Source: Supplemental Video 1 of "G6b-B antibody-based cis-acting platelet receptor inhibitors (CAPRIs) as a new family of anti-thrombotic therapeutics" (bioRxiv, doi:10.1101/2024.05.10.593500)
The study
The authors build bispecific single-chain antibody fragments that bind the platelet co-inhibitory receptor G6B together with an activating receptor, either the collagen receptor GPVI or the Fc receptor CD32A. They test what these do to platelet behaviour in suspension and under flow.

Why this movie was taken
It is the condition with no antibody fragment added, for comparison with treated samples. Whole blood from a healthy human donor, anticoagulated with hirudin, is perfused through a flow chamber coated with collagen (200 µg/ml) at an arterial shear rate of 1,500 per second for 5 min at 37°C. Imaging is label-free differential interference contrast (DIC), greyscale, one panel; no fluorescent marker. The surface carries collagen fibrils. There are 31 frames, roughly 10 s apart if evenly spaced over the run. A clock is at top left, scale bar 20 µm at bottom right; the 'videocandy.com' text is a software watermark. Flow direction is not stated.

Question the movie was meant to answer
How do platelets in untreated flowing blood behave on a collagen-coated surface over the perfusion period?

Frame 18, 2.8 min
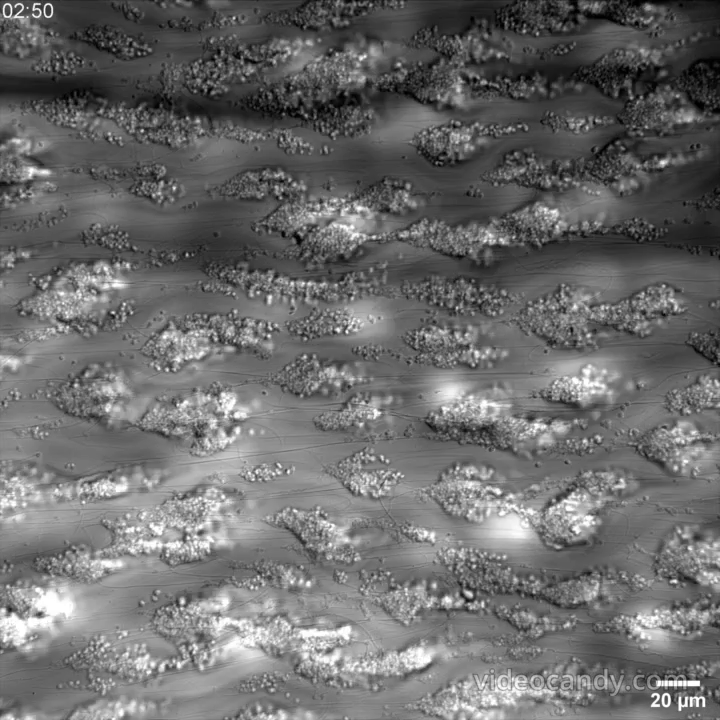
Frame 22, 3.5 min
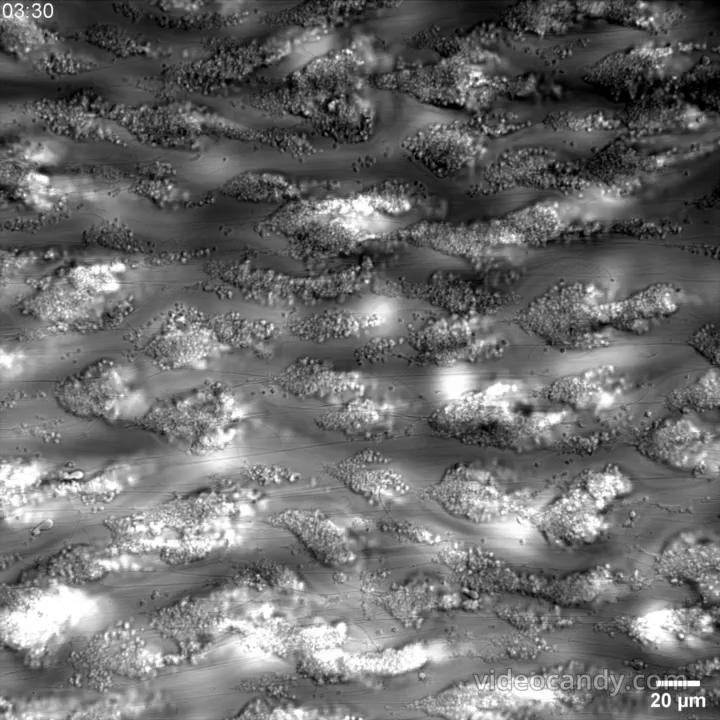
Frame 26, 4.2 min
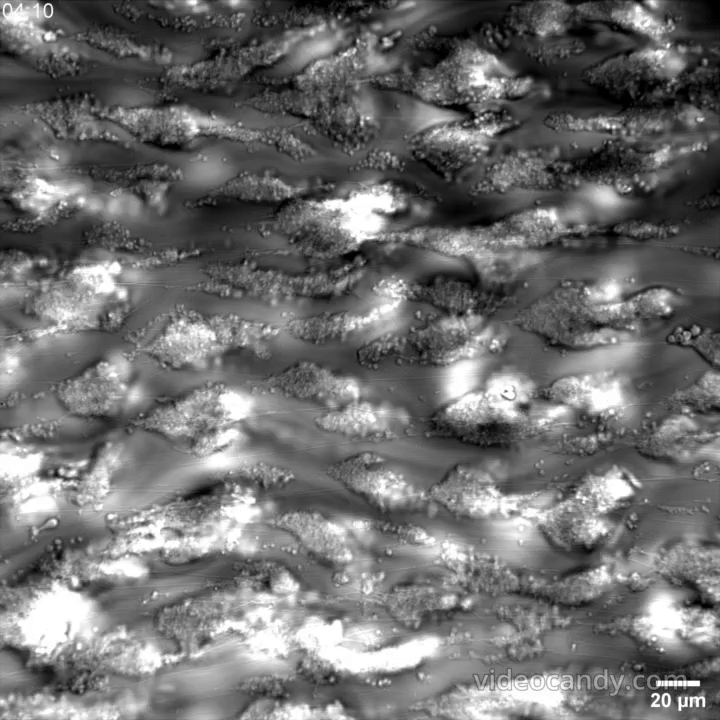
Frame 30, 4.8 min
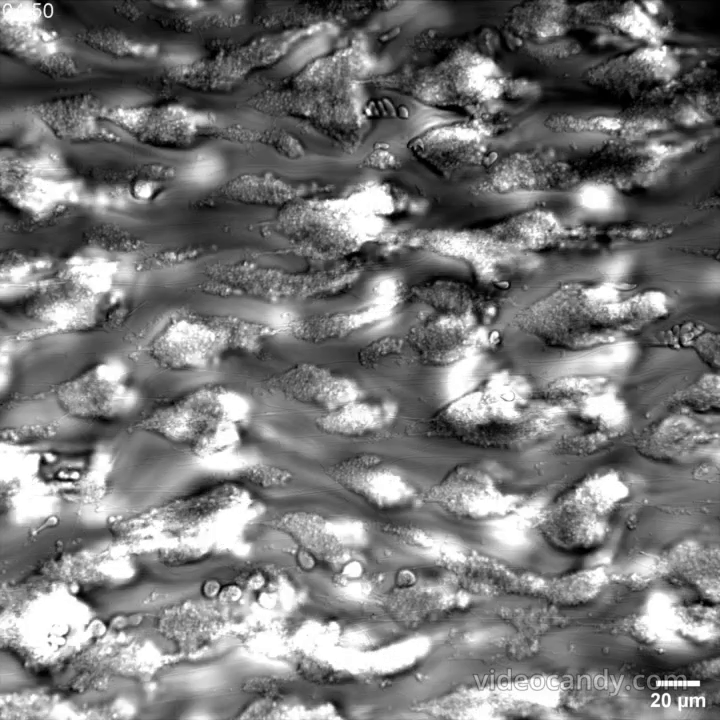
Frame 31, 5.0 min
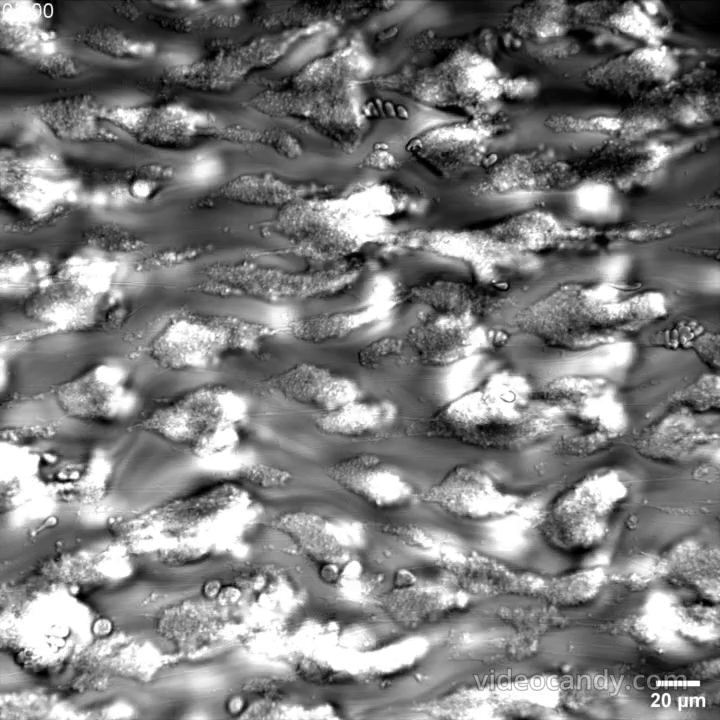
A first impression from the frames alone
Larger smooth cells accumulate abruptly late, after platelet coverage has almost stopped widening. Frames: only a handful of larger cells are held up to 4.2 min. They then multiply at several separate sites between 4.3 and 4.8 min, although the thrombi had already filled more than half the field for over a minute. Established: at steady arterial shear, red cells and leukocytes are not expected to collect readily on platelet thrombi, and narrowing channels at constant pump flow should raise shear between thrombi. Inference: the delay and near-simultaneous onset suggest a threshold. Possibilities are a local or global drop in flow, sheltered pockets becoming deep enough, or thrombus surfaces becoming adhesive (P-selectin, phosphatidylserine). The background does not predict this.

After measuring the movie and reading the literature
Blood cells lodge late among platelet clots
In one movie of untreated blood flowing over collagen, the number of larger blood cells held among the platelet clots rose from about 3 at three and a half minutes to about 34 at five minutes, and a similar late rise was clear in 2 of 5 other movies, all of treated blood; why it happens was not tested.

What was not tested comes first: shear, flow speed, thrombus height, pump pressure and cell identity were not measured, and no second untreated movie was available. The cause is therefore inferred.

What is seen: platelets form streaks and then tall-looking, lobed thrombi, and larger blood cells join them late. By manual, unblinded count about 3 are held at 3:10-3:30, 7-8 at 3:50, 13 at 4:10, 30 at 4:40 and 34 at 5:00. The rise is real but not a single switch. About five cells already form a cluster at 4:00, one cell is tethered by 3:30, and a stack of four behind the upper thrombus is complete only at 4:50. A focus change at 3:30-3:50 may inflate the first small step but precedes most arrivals.

Some cells look like red-cell discs stacked edge-on. Others are round and textured, mostly 8-11 um (7 of 10 fits), some shifting position; these may be leukocytes.

In the control, a coverage proxy levels off by about 3:20. The late rise is clear in 2 of 5 other movies, weak in 1, and rare or absent in 2. Against a simple link to clot load, two movies with the same final coverage as Video 4 hold far fewer cells. One movie per treatment says nothing about drug effects.

My preferred explanation (about 55%) is retention in wakes, stagnation points and narrow channels around large merging thrombi, perhaps with leukocyte binding to activated platelets. Some cells in open channel or on lobe tops do not fit sheltering, and positions were not tested against chance. A partial slowing of flow (about 25%) is open: free red cells never become sharp in open channels and control coherence does not fall, but frame correlation rises in Videos 4 and 8 and streaks become less elongated, which could mean slower flow, static structure or focus.

The source paper reports only platelet coverage and volume here (Fig 6A, 6B, methods, supplements). The nearest opened paper found leukocytes generally absent during thrombus build-up at 1,000 s-1 and introduced them with a 10 s flow disturbance; another showed nucleated cells crawling among thrombi at 100 s-1. What remains new is modest: a timed late build-up of mixed unlabelled cells at nominal 1,500 s-1. Deciding tests are pressure and bead velocity from 3 to 5 min, CD45 and glycophorin A labels, thrombus height, and replicate controls.

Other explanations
1. Partial or brief drop in flow (about 25%). For: PMC10443630 had to interrupt the pump for 10 s to introduce leukocyte adhesion; the control and Videos 4 and 8 all begin between about 3:10 and 3:50; some streak measurements go this way: frame-to-frame correlation in open channels rises from about 0.33 to 0.66 in Video 4 and 0.33 to 0.59 in Video 8 (frames 19 to end), and the along/across-flow gradient ratio rises from 0.29 to 0.44 in Video 4 and from 0.33 to 0.42 in the control. These could also reflect static structure or focus. Against: no sharp free red cells fill the open channels in frames 27-31, as in halted blood; control streak coherence rises (0.48-0.50 to 0.61) and its frame correlation is nearly flat apart from the focus change. No stopped-flow positive control. A full stop is unlikely; a slowdown is open.
2. Time-dependent adhesiveness (P-selectin, phosphatidylserine) as main trigger (about 15%): for, round mobile cells and some exposed cells on thrombus surfaces; against, disc-like cells also arrive in stacks; no marker, untested.
3. Focus or saturation artefact (under 5% for the whole rise): the focus change precedes most arrivals, and individual cells arrive one by one.
4. Drug effect: not needed for the control; cannot be judged from one movie per treatment.

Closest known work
Nearest opened: PMC10443630 (passages): whole blood over collagen at 1,000 s-1; leukocytes 'generally absent' during thrombus build-up, introduced by a 10 s flow disturbance. Same: leukocytes on collagen platelet thrombi. Differs: imposed flow stop, labelled cells. Left as new here: a count over time of mixed, unlabelled cells at nominal 1,500 s-1 with no stated stop.
PMC8819951 (opened, passages): hirudinated blood, fibrillar collagen, DIC, nucleated cells rolling or crawling among thrombi. Differs: 100 s-1, table counts after 30 min, no red-cell trapping in the passages read.
PMC11552338 (not opened; abstract only): neutrophils among growing thrombi, same type of assay.
PMC3806794 (not opened; abstract only): red-cell hydrodynamics at aggregates. No paper timing red-cell trapping in thrombus wakes was found in 5 searches, which is not an exhaustive search.

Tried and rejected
Streak measures as a flow test: coherence shows no slowdown, but frame correlation and gradient ratio partly point the other way, and there is no positive control; inconclusive. Patch correlation as arrival clock: works for isolated cells only. Radial diameters: 3 of 10 fits failed. Coverage as predictor: fails between Video 4 and Videos 5 and 6. Brightness/saturation as height: not calibrated. Automatic counting not attempted; counts are manual and unblinded.

